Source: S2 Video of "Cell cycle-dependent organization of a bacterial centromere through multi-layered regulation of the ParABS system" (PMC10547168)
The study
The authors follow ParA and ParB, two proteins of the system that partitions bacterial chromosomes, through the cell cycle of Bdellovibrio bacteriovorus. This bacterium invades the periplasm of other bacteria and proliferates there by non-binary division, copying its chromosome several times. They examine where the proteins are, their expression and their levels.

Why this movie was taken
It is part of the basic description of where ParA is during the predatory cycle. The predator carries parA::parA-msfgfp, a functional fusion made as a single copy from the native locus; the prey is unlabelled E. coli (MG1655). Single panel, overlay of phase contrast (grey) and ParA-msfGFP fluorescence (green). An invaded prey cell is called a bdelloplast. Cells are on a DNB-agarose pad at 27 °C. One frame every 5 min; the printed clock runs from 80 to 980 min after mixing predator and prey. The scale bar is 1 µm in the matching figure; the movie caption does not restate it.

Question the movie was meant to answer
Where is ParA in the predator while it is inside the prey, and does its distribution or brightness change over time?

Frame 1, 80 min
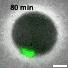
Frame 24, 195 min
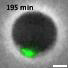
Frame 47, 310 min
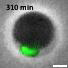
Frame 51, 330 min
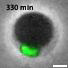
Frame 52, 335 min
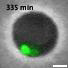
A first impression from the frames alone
Hours of prey protoplast contraction end in a refilling within 5 min. Seen: the dark prey content withdraws from the envelope, leaving a pale crescent, and shrinks to about 2.75 µm while staying dark. Between 330 and 335 min it becomes an even, paler disc filling about 3.2 µm. Quicker lengthening of the ParA zone follows from about 355 min. Inference: loss of water, then rupture of the prey inner membrane and mixing with the periplasm, possibly a discrete step in nutrient access. Growth had already begun, so the step may help growth but did not start it. Abrupt reswelling of an intact protoplast remains possible.

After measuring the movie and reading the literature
Shrunken prey contents suddenly refill the prey shell
In one of three filmed invaded E. coli, the dense cell contents shrank away from the outer shell for almost four hours while the predator grew, then within five minutes spread out, paler, to fill the whole shell again; the cause, perhaps failure of the prey's inner membrane, was not tested.

The event is real but was seen in 1 of 3 bdelloplasts, and the test that would name its cause, separate labels for prey cytoplasm, periplasm and membrane, cannot be run here.

A Bdellovibrio cell grows between the wall and the inner membrane of its prey, so the prey's cytoplasm, still wrapped in that membrane, should shrink as it is eaten. In this movie it does. From about 105 to 330 min the dark prey body contracts from 3.24 to 2.71 µm, at an accelerating pace, while a pale crescent opens beside the predator. Then, between two frames five minutes apart, the body is back at 3.21 µm, centrally paler by 24.5 grey levels, and the crescent is gone. The diameter step is about 23 times the normal frame-to-frame scatter; the pale share of the envelope ring loses 0.48 in one step against a scatter of 0.013. Halo, background and predator position hardly change, so refocusing, drift or splicing are unlikely. The predator did not fill the gap: it reaches that arc only after about 430 min.

The most telling feature comes next. Before the event, content was lost by shrinking while staying dark; afterwards the body keeps its full size for more than three hours and pales. That is expected if the inner membrane stopped being a barrier and cytoplasm spread out to the wall. I infer this at about 65%. Reswelling of a sealed protoplast, or an environmental or imaging trigger, remains possible. Against simple mixing, a darker rim is left at lower right, and a crude content index rises from 0.76 to 0.84 at the step instead of staying level.

The suggested benefit for growth is not established. Some fits put faster growth of green area at 340-355 min, but the break moves with the window and a smooth curve often fits better.

The sudden step is absent from the other two movies: S1 contracts slowly without refilling, and S3 pales gradually with little contraction. A universal abrupt stage is therefore not supported.

The source paper does not mention it in the text searched. Fig 1F shows the same cell at 285 and 395 min, straddling the event, and its schematics draw a steadily smaller prey body; several other figures were not opened. A review cites 1984 work that the host inner membrane remains intact, which counts against rupture. The nearest opened paper, with labelled prey, shows collapsed membrane remnants but, in the passages read, no mid-growth refill. Fenton 2010 was unavailable. Two-colour prey in many bdelloplasts would decide it.

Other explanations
1. Abrupt reswelling of a still-sealed protoplast by water entry (about 23%). For: original diameter is regained exactly and the index is not reduced. Against: contraction never resumes in the next 3.5 h although it had been accelerating; content then pales in place. Not excluded without compartment markers. 2. Abrupt change of pad osmolarity or temperature, or stress from repeated imaging, as the sole cause (about 9%; it could also trigger rupture). For: one event in one cell; no neighbouring cells are visible in this crop, so this was not testable. Against: no shift of halo or background at 335 min. 3. Splice, focus change or display rescaling (about 1%). Against: predator position, halo and clock continue; the change is opposite in sign at centre and rim. 4. Predator growth or movement filling the crescent (about 2%). Against: the refilled arc extends over roughly 0-75 degrees in one frame, while the predator reaches there only after about 430 min in the phase and ParA kymographs.

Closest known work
Nearest opened paper: PMC4876506: prey with mCherry in cytoplasm and periplasm; wild-type predators grow between wall and inner membrane, small membrane pieces remain at the end, and mutant ghosts hold a deflated inner-membrane vesicle. Same compartments; no abrupt refill in the passages read. What is left as new is only the abrupt mid-growth refill, in one bdelloplast. PMC10482364 (opened): review citing Cover, Martinez and Rittenberg 1984 for an intact inner membrane with partly equilibrated cytoplasmic and periplasmic pools; partly conflicts with rupture. The 1984 paper was not read. PMC10225642 (opened): lists how the predator gains access to prey cytoplasmic contents as an open question. PMC12546842 (opened): proteome and prey-lytic protease, placed at exit; no mid-growth refill in passages read. PMC10294633 and PMC11318664 (opened): prey contents described only as consumed. PMC3008530 (Fenton 2010, backlit prey time-lapse) could not be opened and might contain it. PMC10865782 (title and opening only): sudden holin lesions of the inner membrane in phage lysis, a known kind of abrupt failure, but with explosive lysis, which does not happen here.

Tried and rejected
First circle fit used a wrong array axis and was discarded; redone in a check. Attribution of the refilled arc to the predator body rejected by kymograph. The S1 fit jump at 436 min was not counted as a refill: frames show the predator displacing the outline and the prey remaining compact and dark, and the ring test shows no drop there. The 0.10 ring drop in S3 at 555 min has no matching diameter or grey step. The growth-acceleration link was tested and not established; ParA-positive area is clipped in display and is only a proxy for length.

